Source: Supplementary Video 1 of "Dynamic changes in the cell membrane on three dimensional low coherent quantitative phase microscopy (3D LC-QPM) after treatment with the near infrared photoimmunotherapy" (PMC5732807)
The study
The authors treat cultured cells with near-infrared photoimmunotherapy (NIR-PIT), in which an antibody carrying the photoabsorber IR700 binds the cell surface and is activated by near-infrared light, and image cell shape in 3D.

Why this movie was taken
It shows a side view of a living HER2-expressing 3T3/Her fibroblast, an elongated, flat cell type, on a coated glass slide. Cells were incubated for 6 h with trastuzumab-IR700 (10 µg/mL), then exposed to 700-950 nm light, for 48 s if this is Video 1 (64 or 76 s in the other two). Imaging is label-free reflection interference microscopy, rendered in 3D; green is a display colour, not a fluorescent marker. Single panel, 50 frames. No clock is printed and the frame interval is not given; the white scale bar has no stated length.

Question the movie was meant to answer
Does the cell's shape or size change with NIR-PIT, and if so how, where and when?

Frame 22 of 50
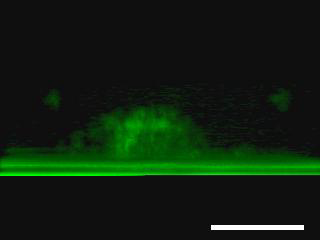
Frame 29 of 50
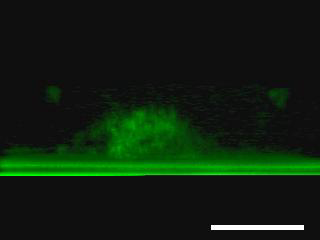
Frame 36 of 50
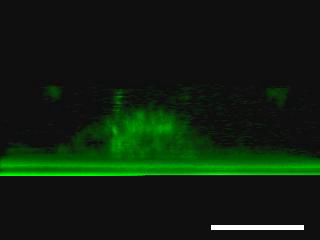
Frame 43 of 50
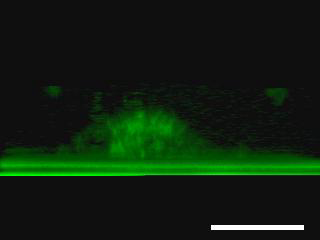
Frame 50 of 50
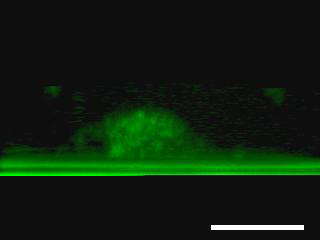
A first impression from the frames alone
Marginal patches hold their place while bodies in the medium drift past, so they are probably tethered to the cell. Seen: faint striped columns in the medium mostly travel the same way, toward and past the shoulder side. One goes from beyond the far flank (about frame 30) to over the hump (about frames 43-45). Another goes from the hump edge (about frame 36) to beyond the shoulder bleb (about frame 50). Over the same frames both marginal patches barely move sideways. Known: free vesicles at a similar height should be carried by the same flow. Inference: the patches are caps of blebs, or vesicles on membrane tethers, still joined to the margins by walls too steep to reflect light back. The notes treated the columns and patches separately and left detached vesicles open. This is the best internal evidence against free vesicles.

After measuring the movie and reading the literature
Hovering patches stay put, so probably held
In one fibroblast killed by light-activated antibody, two of two bright patches that seem to hover over the cell's thin ends barely move sideways for about ten minutes, so something is probably holding them, most likely large blebs beneath; no connection was seen, and the drifting streaks first used to argue this cannot be placed at the same depth.

The decisive tests, the raw 3D stack and a membrane dye, are unavailable, and no wall or stalk shows under either patch even after averaging. Attachment is therefore inferred.

Activated trastuzumab-IR700 makes the thin ends of this HER2 fibroblast bleb and burst. Two bright patches emerge over those ends, climb, and seem to hover. Are they loose pieces, or tops of something still attached?

The first reader saw striped columns drift past while the patches stayed. That is correct. One column crosses from x 258 to 126 in frames 29-45, about -7.8 px/frame, beating all 300 shuffled controls. The left patch shifts 0.45 px in frames 20-50; the right creeps 5.8 px toward the cell, the way the columns go but about 70 times slower.

The step to 'tethered' is weaker. Columns extend through most of the imaged depth, so they are probably bodies moving during or above the depth scan. Speeds differ threefold and an earlier streak runs backwards. They define no current at patch height. The patches are also cut off by the roof of the imaged volume.

A better argument needs no columns. At about 30 s per frame and a 20 um bar (both inferred), a free sphere of 1.7-10 um radius in water-like medium should jiggle about 3-13 px per frame. Both patches, 2 of 2, step about 0.45 px, and the tracker recovered imposed 3 px steps. Something holds them, about 80%.

What holds them is less sure. Top and bottom views of this cell at 417.2 s mark a bleb at each end near the same x, with a faint ring at the right one. Large blebs with walls too steep to return light fit best, about 60%; a vesicle stuck to debris or a thin tether fits too.

In the two other movies one tracked margin body each stays near its end: one drifts 10 px inward while sinking, one swings out and returns. Against this, a fragment in movie 2 rose to the roof and was gone within a few frames, so some pieces may be free. The paper arrows the margin bodies of those two cells as flying fragments, still at the ends near 590 s.

The paper marks blebs and fragments but tracks neither. Attached balloon-like blebs are known in other lytic deaths. What is left as new is a measurement on two patches in one cell: a useful caution about reading hovering spots as flying pieces, not a new phenomenon.

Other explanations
1. Free 'flying fragments': about 15% for these patches. For: dark gap below; paper's term; 1 movie-2 fragment did leave the view. Against: 0.45 px steps, flat with lag on the left.
2. Detached vesicle held by a thin tether, debris or leaked gel-like material: about 20%. Not separable from a bleb top here; the right patch's slow creep fits it equally well.
3. Fixed optical ghost: about 5%. Against: patches appear only after exposure, at different frames (about 10 and 15), and climb tens of px.
Columns: bodies moving during or above the depth scan, about 85%. For: other movies show streaks, one a smooth C curve (movie 3 fr 48); streak positions in movie 2 jump about 20 px SD between frames. This is inferred; a scan fault is made unlikely only for column A.

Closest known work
Nearest: PMC5732807 (opened), the source: same cell, blebs at both ends, hovering pieces named flying fragments. New here: only the tracking, showing 2 of 2 patches do not jiggle like free bodies. PMC6294780 (passages opened): attached balloon-like blebs in necroptotic and pyroptotic macrophages; different trigger and imaging. PMC12384366 (passages opened): interferometric time-lapse of apoptosis and ethanol necrosis with blebs and leakage; no hovering caps in the passages read. PMC10753850: query returned only title lines, not read. PMC9027987: abstract only; NIR-PIT swelling, blebbing, rupture.

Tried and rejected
Wall or stalk in averaged frames: none, uninformative. One shared flow: rejected, speeds differ 3.4-fold and frames 7-9 run backwards. Column A as noise: rejected by shuffling. Height plateau as evidence: rejected, clipped. Tracker insensitivity: rejected by synthetic shifts. Movie 3 step SD over frames 9-48 (6.7 px) discarded: the tracker jumped to a streak, seen in frame 48. First draft's 75% for attached blebs lowered to 60% after the Fig. 1B-C labels and the movie-2 counter-case. Searches found no attachment test for NIR-PIT fragments; titles and abstracts only.

